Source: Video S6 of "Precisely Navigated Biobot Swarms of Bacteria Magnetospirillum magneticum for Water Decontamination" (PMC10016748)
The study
The authors use the magnetotactic bacterium Magnetospirillum magneticum AMB-1, which makes magnetite crystals (magnetosomes) inside the cell, as a living microrobot. They test how it responds to a custom-made rotating magnetic field and whether it can take up a pesticide from water.

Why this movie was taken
It belongs to the motion study, in which cells were grown, centrifuged and transferred to different liquids. Two pairs of coils on an inverted microscope produced the field (3 Hz, 5 mT), here in the automated, programmed clockwise mode rather than under manual joystick control. After a title card there are four panels: DW (distilled water, top left), growth medium (top right), tap water (bottom left) and river water (bottom right). Cells are unlabelled; recording was with a 100× objective. Coloured outlines and dotted lines are tracking-software overlays (yellow in DW and medium, blue in tap water, red in river water), not fluorescence. Scale bar 10 µm; no clock is printed and the frame interval is not given.

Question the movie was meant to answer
How do the bacteria move under this programmed field, and does their motion differ between the four liquids?

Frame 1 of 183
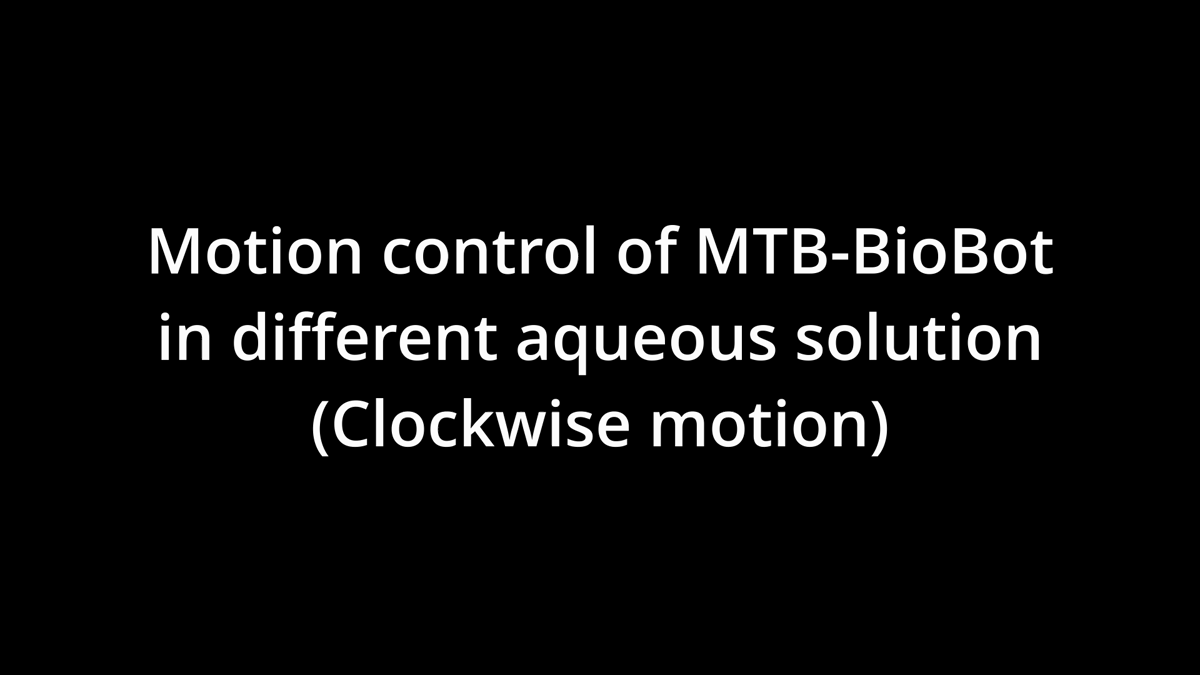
Magnetospirillum magneticum AMB-1 combines a compass with a propeller. From other work, this spiral bacterium grows magnetite crystals inside membrane vesicles, the magnetosomes, and the actin-like filament MamK helps organise them into a chain along the cell's long axis. The chain's magnetic moment lets an external field turn the whole cell passively, even a dead one. Propulsion is separate: flagella at both poles are driven by rotary motors powered by an ion gradient across the inner membrane.

A rotating field therefore tests a balance between magnetic torque and viscous drag. If the torque suffices at 3 Hz and 5 mT, the cell should turn with the field, and a swimming cell should curve; if not, it slips behind. A cell without working flagella could still spin, or roll along a surface if the field rotates out of plane. The four liquids should differ little in viscosity, so differences in motion would more probably reflect ions, osmotic stress, energy supply, surface adhesion or cell-to-cell variation in magnetosome content.

No cells are visible yet. The title card announces "clockwise motion", which states the programmed intention and is not evidence that any bacterium is swimming, rotating or responding.

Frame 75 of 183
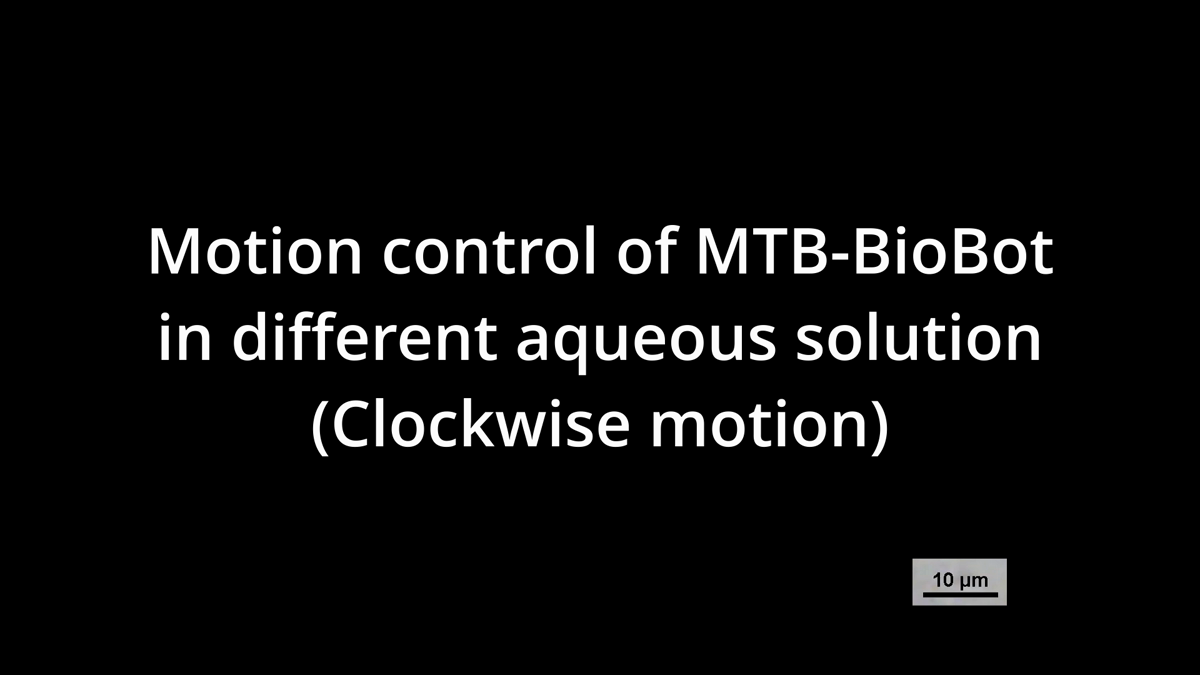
The bacteria are still out of sight, so this interval says nothing yet about swimming, turning or differences between the liquids; only the 10 µm scale bar has appeared over the title card.

The bar does allow a prediction. From other work, AMB-1 cells are typically a few micrometres long and swim at up to a few tens of micrometres per second. A cell swimming steadily at 30 µm/s while its magnetosome chain follows a 3 Hz field rotating in the focal plane would cover 10 µm per turn, closing a circle only about 3 µm across, roughly its own length. A faster cell would draw a wider circle, and one without propulsion would spin almost in place. Much larger loops would suggest that the heading is turning more slowly than 3 Hz, through slippage or a different programmed steering sequence, or that the cell is rolling along a surface.

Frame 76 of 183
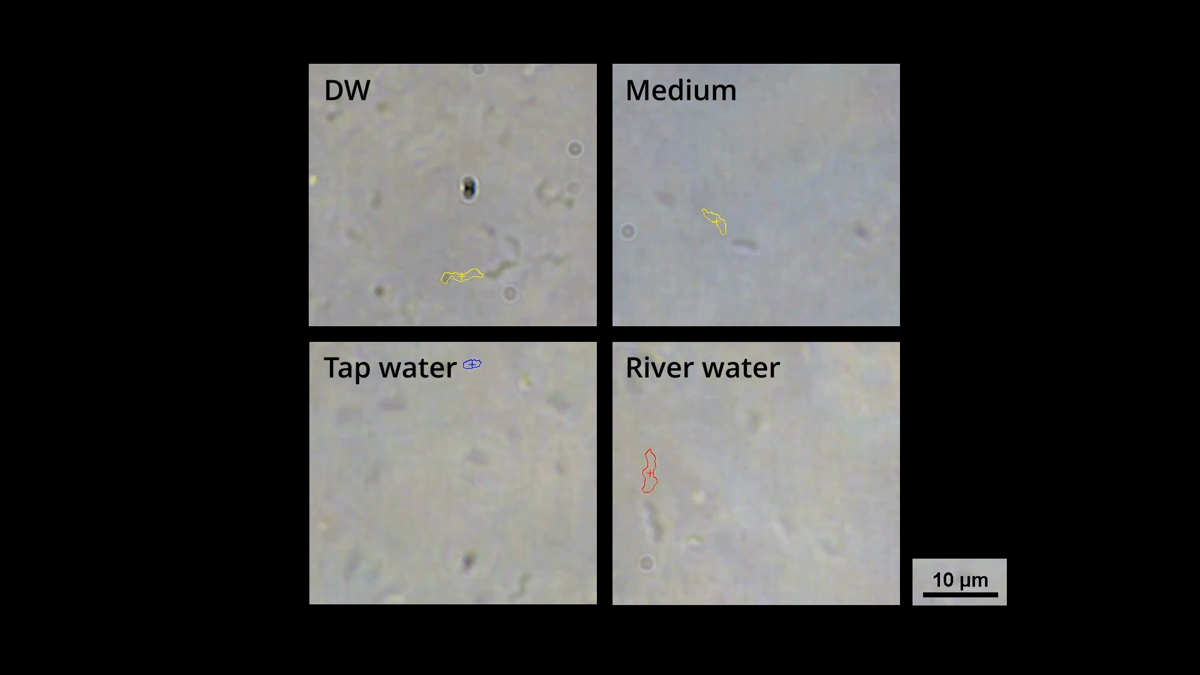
The bacteria are now in view in all four liquids, but this is their first image, so it shows body form and heading, not yet swimming or turning. The tracked outlines span about 6.5 µm in distilled and river water and 4.5 µm in medium, but under 3 µm in tap water. That cell may be shorter, perhaps recently divided, or tilted out of the focal plane; the wavy outline in distilled water fits a spiral body, though blur makes that tentative.

In distilled water, medium and river water an elongated body lies just outside the outline, while the outline itself encloses little that looks like a cell. The overlay may therefore mark a place the cell does not occupy in this image, so outline and body should not be read as two cells lining up, or failing to line up, with one field. A shared field should bring free, similarly magnetic cells into line, but testing that needs two real cells in the same panel. Headings cannot be compared between panels, because the field phases may differ.

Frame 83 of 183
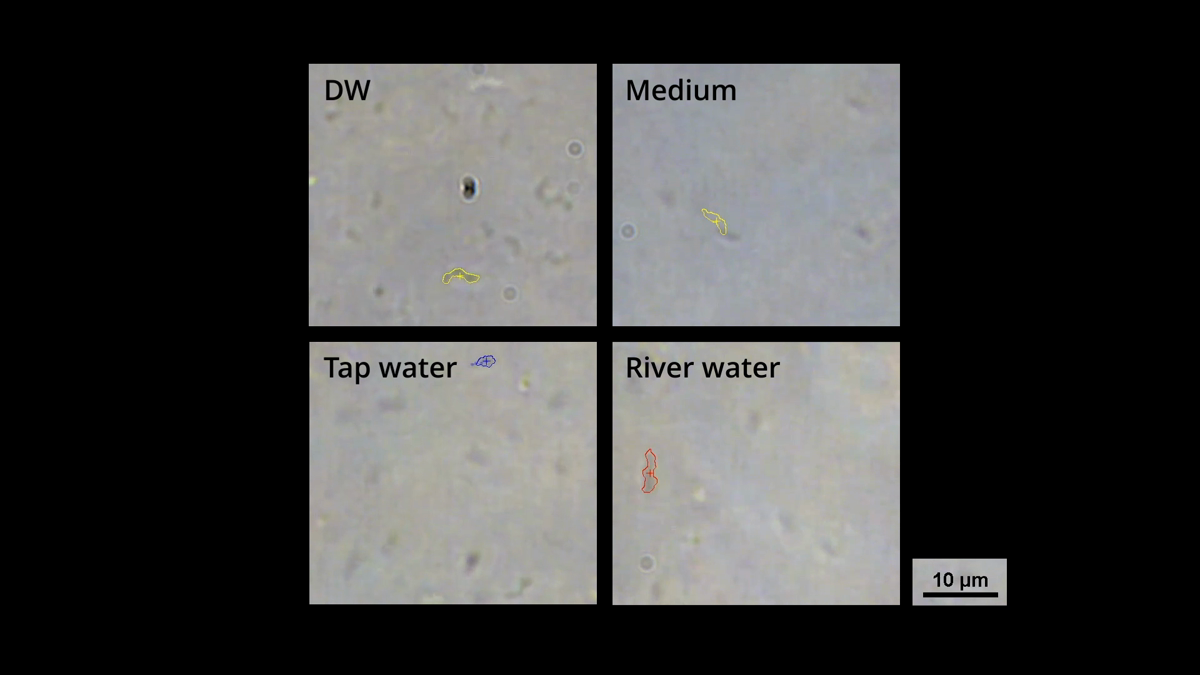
The bacteria are swimming, each along its own long axis, which points to flagellar thrust. A uniform field turns a magnetosome chain but hardly pulls it, and rolling would more likely carry a cell sideways. In distilled water a wavy cell glides about 6 µm into the waiting outline; in river water one advances about 7 µm, and in medium about 2 to 3 µm. Nearby specks stay put, so bulk flow is unlikely. The tap-water outline starts to shift only near the end, by about 2 µm.

Untracked bacteria swim too. In distilled water a second wavy cell glides along its own length on nearly the same heading as the tracked one. In medium a neighbour covers about 4 µm in three frames while the tracked cell covers about 1, on a heading within a few tens of degrees of it. Similar headings at unequal speeds are what a shared field acting on self-propelled cells would give, and they show that one liquid can hold fast and slow swimmers.

The tracked medium cell swings modestly clockwise as it advances, consistent with magnetic steering; the smaller tilts elsewhere could be helical wobble. Without a frame interval, these distances do not rank the liquids.

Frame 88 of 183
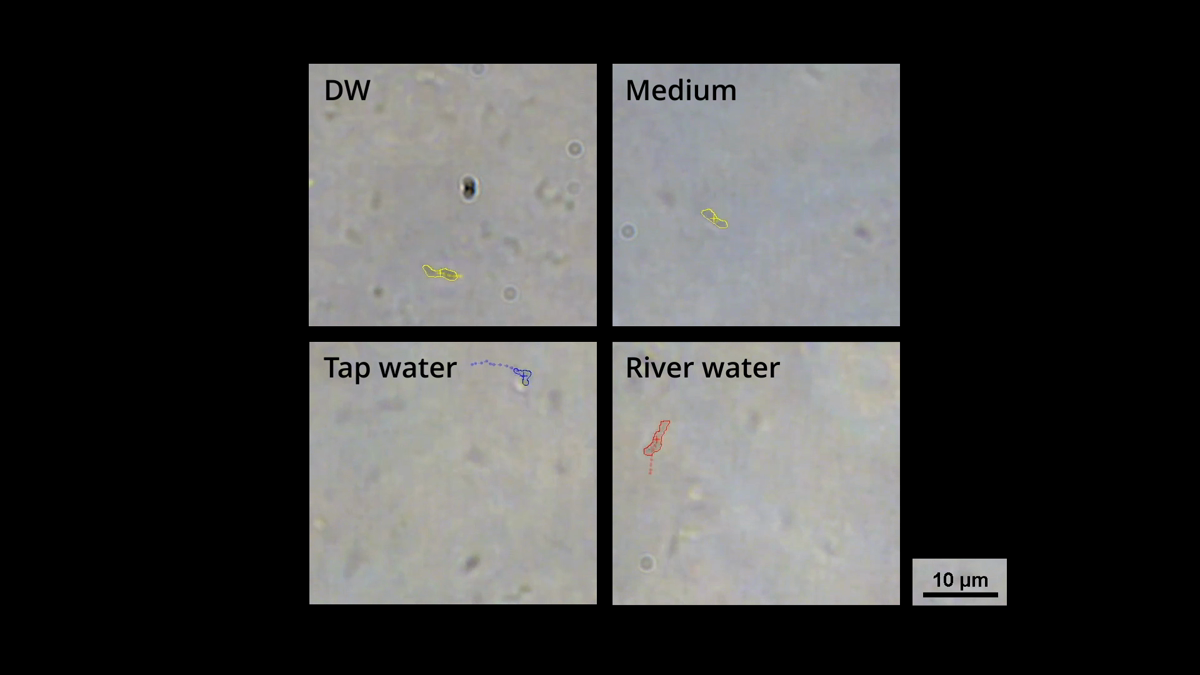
The bacteria are now being steered while they swim: heading and path bend together, as expected if the magnetic torque on the magnetosome chain turns a cell that its flagella keep pushing forward. The river-water cell advances about 4 to 5 µm while its long axis leans roughly 20° clockwise. The tap-water cell travels about 5 µm as its track arcs over, also clockwise. Its final sharp hook is less certain, because the outline now touches a stationary particle.

Both bends imply a radius near 10 µm, whatever the frame interval. Staying locked to 3 Hz on that curve would need nearly 200 µm/s, well above speeds reported for AMB-1, so the cells either slip behind the field or follow a slower programmed sequence.

Untracked cells bend the same way. The wavy neighbour in distilled water swings clockwise to head slightly upward across the field, the medium neighbour also curves clockwise, and a bacterium that has just entered the river-water panel swims nearly parallel to the tracked one. The tracked distilled-water cell moves about 3 µm with little bend yet. The medium cell only reaches its outline near the end; its apparent tilt change is the outline snapping from a fixed shape onto the real body, not a turn.

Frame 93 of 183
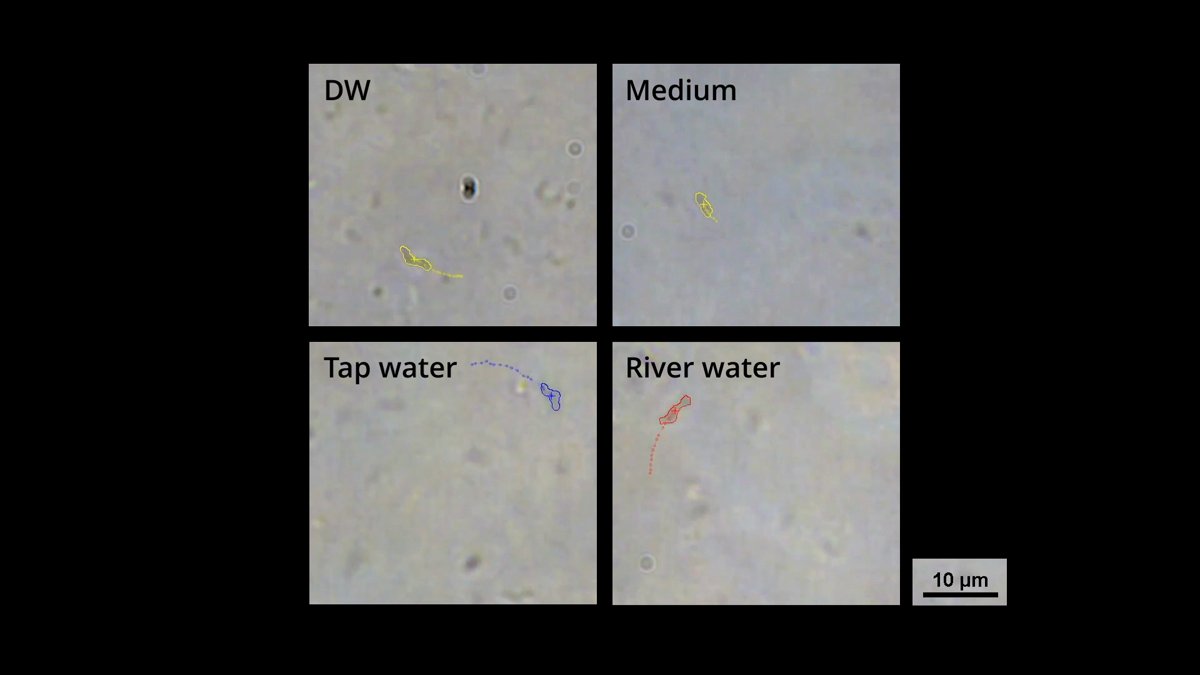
All four tracked bacteria now turn clockwise while swimming, so steering appears in every liquid. The river-water and tap-water cells each advance nearly 5 µm and bend by roughly 20°. The distilled-water cell covers about 3 to 4 µm, and its path lifts clear of its first, nearly straight stretch. The medium cell moves only 2 to 3 µm, yet its path bends by a similar amount.

A shared field would explain these similar turns over unequal distances: torque on the magnetosome chain sets the heading, flagellar thrust sets the speed, and a slower swimmer draws a tighter curve. This holds only if the panels play at the same rate. The untracked river-water bacterium strengthens it, because two cells under one field are free of that doubt: it covers about 6 µm while turning clockwise with the tracked cell, their headings within about 15 to 20° of each other.

The tap-water cell passes the particle smoothly, so the sharp hook was not a real turn. Its outline shrinks and regrows within single frames, so its early short length probably reflected poor contrast or tilt, not recent division.

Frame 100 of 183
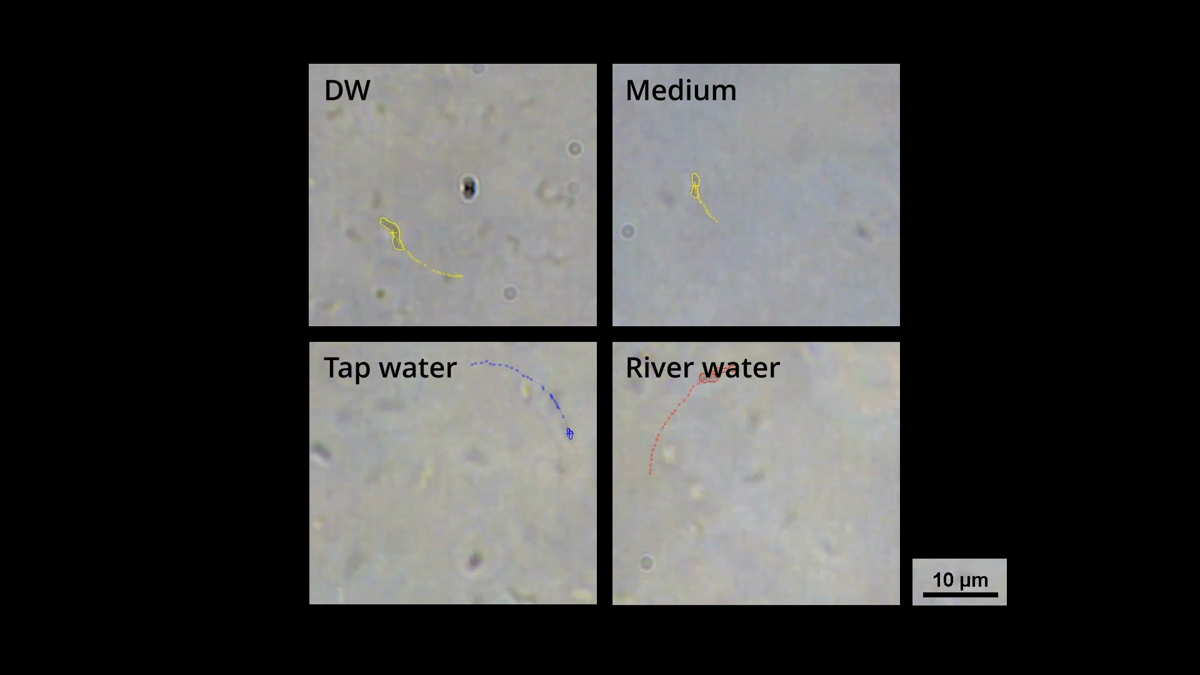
The bacteria keep turning clockwise without a visible stop or reversal, so the steering is sustained, not a brief realignment. The distilled-water, medium and river-water cells advance about 5, 3 and 7 µm and their paths bend by roughly 20 to 30°. The river-water value is rougher because the cell now passes behind its label. This supports a turning rate set by the shared field, with flagellar thrust setting how far each cell travels.

The untracked river-water bacterium is the strongest support so far. It runs well inside the tracked arc, yet its body and path swing from steeply upward toward horizontal in step with the tracked cell. Hydrodynamic circling near glass can give one-handed arcs in other bacteria, but it should leave separate cells with unrelated headings, so it now explains this pair poorly, though one pair could still match by chance.

The longer tracks revise my 10 µm radius: the arcs now imply roughly 12 to 17 µm, and perhaps 9 µm for the slow medium cell, so lock-step turning at 3 Hz looks even less likely. The tap-water cell also bends onward, but its outline collapses to a speck, so its apparent pause and sprint are probably tracking errors.

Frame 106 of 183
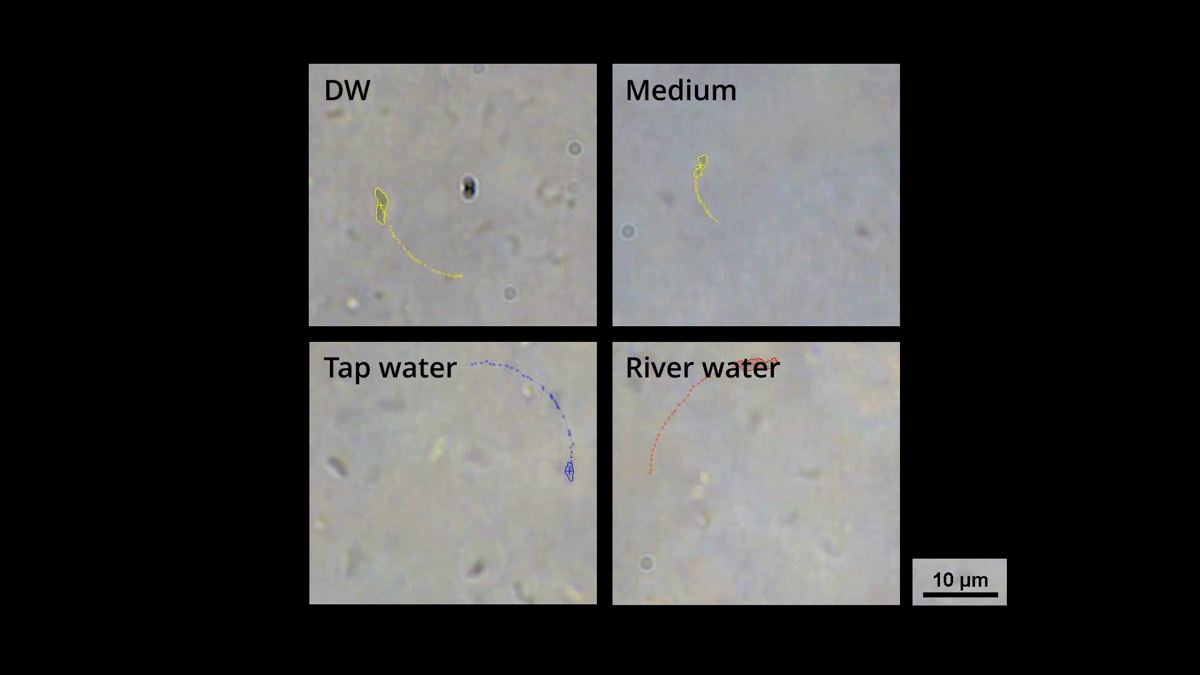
The bacteria have now held the clockwise turn through about a quarter circle in three of the liquids. Since their first tracked movement, the distilled-water, river-water and tap-water cells have each swung by roughly 80 to 90°, and the medium cell by about 60°. In this interval they advance about 3 to 4, 6, 5 and 3 µm respectively, with no clear stop or reversal, so thrust persists while the steering continues.

The fuller arcs revise my radii to about 10 µm in distilled water, 14 µm in river and tap water, and 8 µm in medium. Smaller radii still accompany shorter advances, as a shared turning rate predicts. The untracked river-water bacterium levels out to a nearly horizontal heading together with the tracked cell, so the two have turned in parallel for more than 20 frames.

Not every body obeys. In the same river-water panel a bright compact body travels several micrometres on a nearly fixed, oblique heading. In tap water an untracked elongated body shifts 2 to 3 µm along its own axis, as a swimmer would, while the tracked cell has turned away from it; the tap-water outline itself regrows and moves on smoothly, supporting a tracking error earlier.

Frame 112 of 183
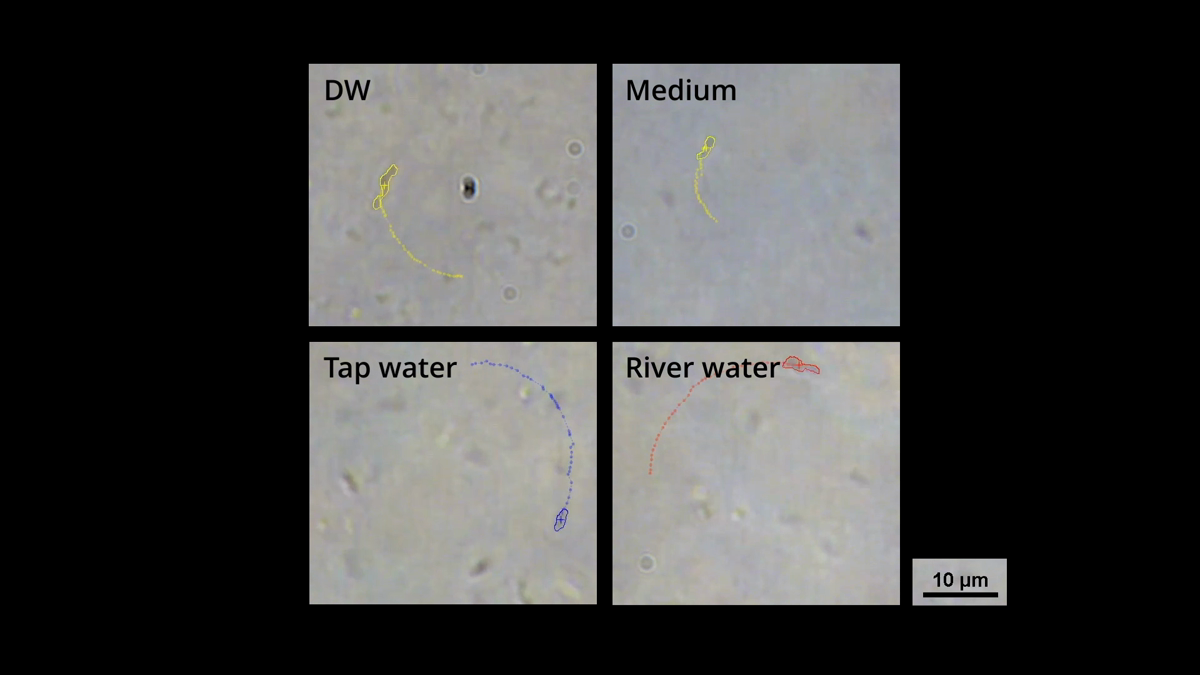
The bacteria keep swimming through the same clockwise turn, with no stop or reversal, so flagellar thrust and steering still act together. In distilled, tap and river water, headings have now swung about 105 to 115° since tracking began, so these cells are past a quarter circle; the medium cell has reached nearly 80°. The tap-water and river-water cells advance about 6 to 7 µm, the distilled-water cell about 4 and the medium cell just over 2, yet all but the medium cell swing by a similar 20 to 25°. Its 16° is a little slower, but so small an outline does not justify inferring a weaker magnetosome chain.

The untracked river-water bacterium tips past horizontal onto a downward heading just as the tracked cell does, so their turns stay in step.

The untracked tap-water body shifts another 2 to 3 µm along its long axis, and neither its axis nor its heading has turned noticeably since it came into view, although its tracked neighbour has swung through more than 60°. That makes a swimming but weakly magnetic bacterium more likely than a drifting particle, so uniform steering of the whole population is not shown.

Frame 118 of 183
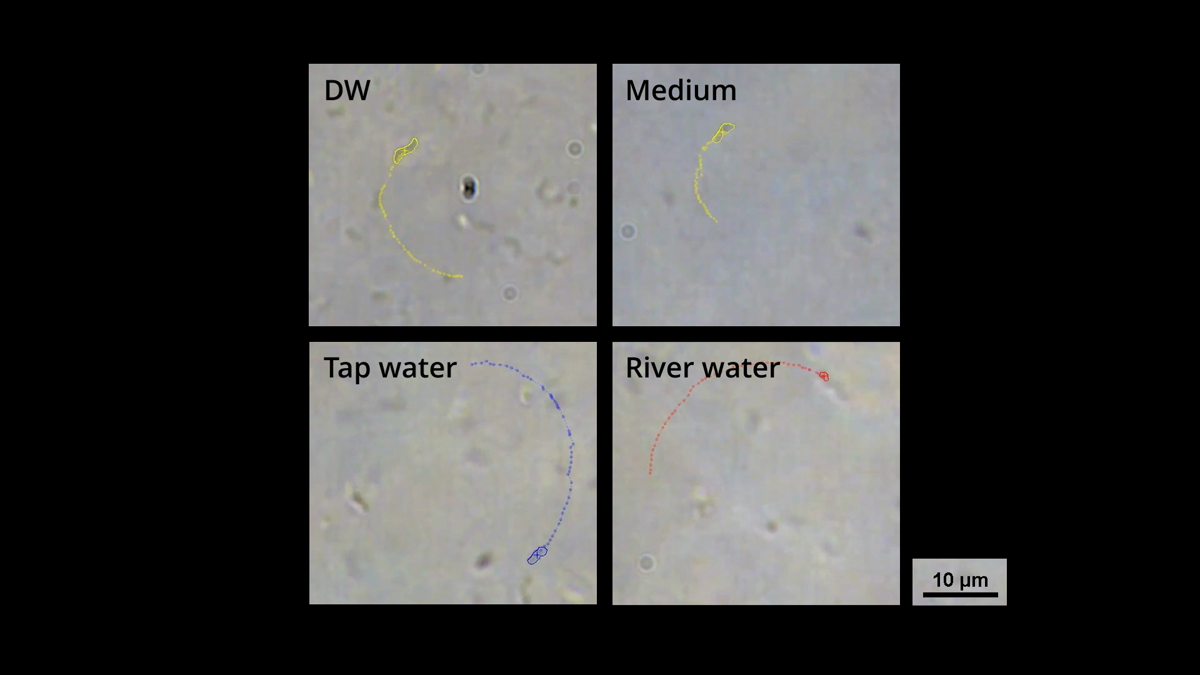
The bacteria stay under combined flagellar thrust and clockwise steering, and have gone well beyond a right-angle turn in most liquids. Cells in distilled, tap and river water have swung roughly 125 to 140° since tracking began, the medium cell about 100°. The tap-water cell advances nearly 6 µm, the fronts of the distilled-water and river-water cells nearly 5 µm, and the medium cell about 3 µm. The medium cell swings about 20°, close to the others, so its small lag does not point to a weaker magnetosome chain.

The untracked river-water bacterium leaves the panel heading obliquely downward, almost parallel to the tracked cell. It has turned clockwise through about 100° since entering, on a wider arc and somewhat faster, which fits one field setting heading and each cell's flagella setting speed. The bright compact body in the same panel keeps its nearly straight course.

The river-water outline shrinks to a spot while a pale, elongated body extends ahead of it, pointing along the curve. The cell has probably shifted in focus or tilted, changing its contrast, so the outline understates its advance. The swimming is therefore not strictly confined to the focal plane, although the turn is mainly in it.

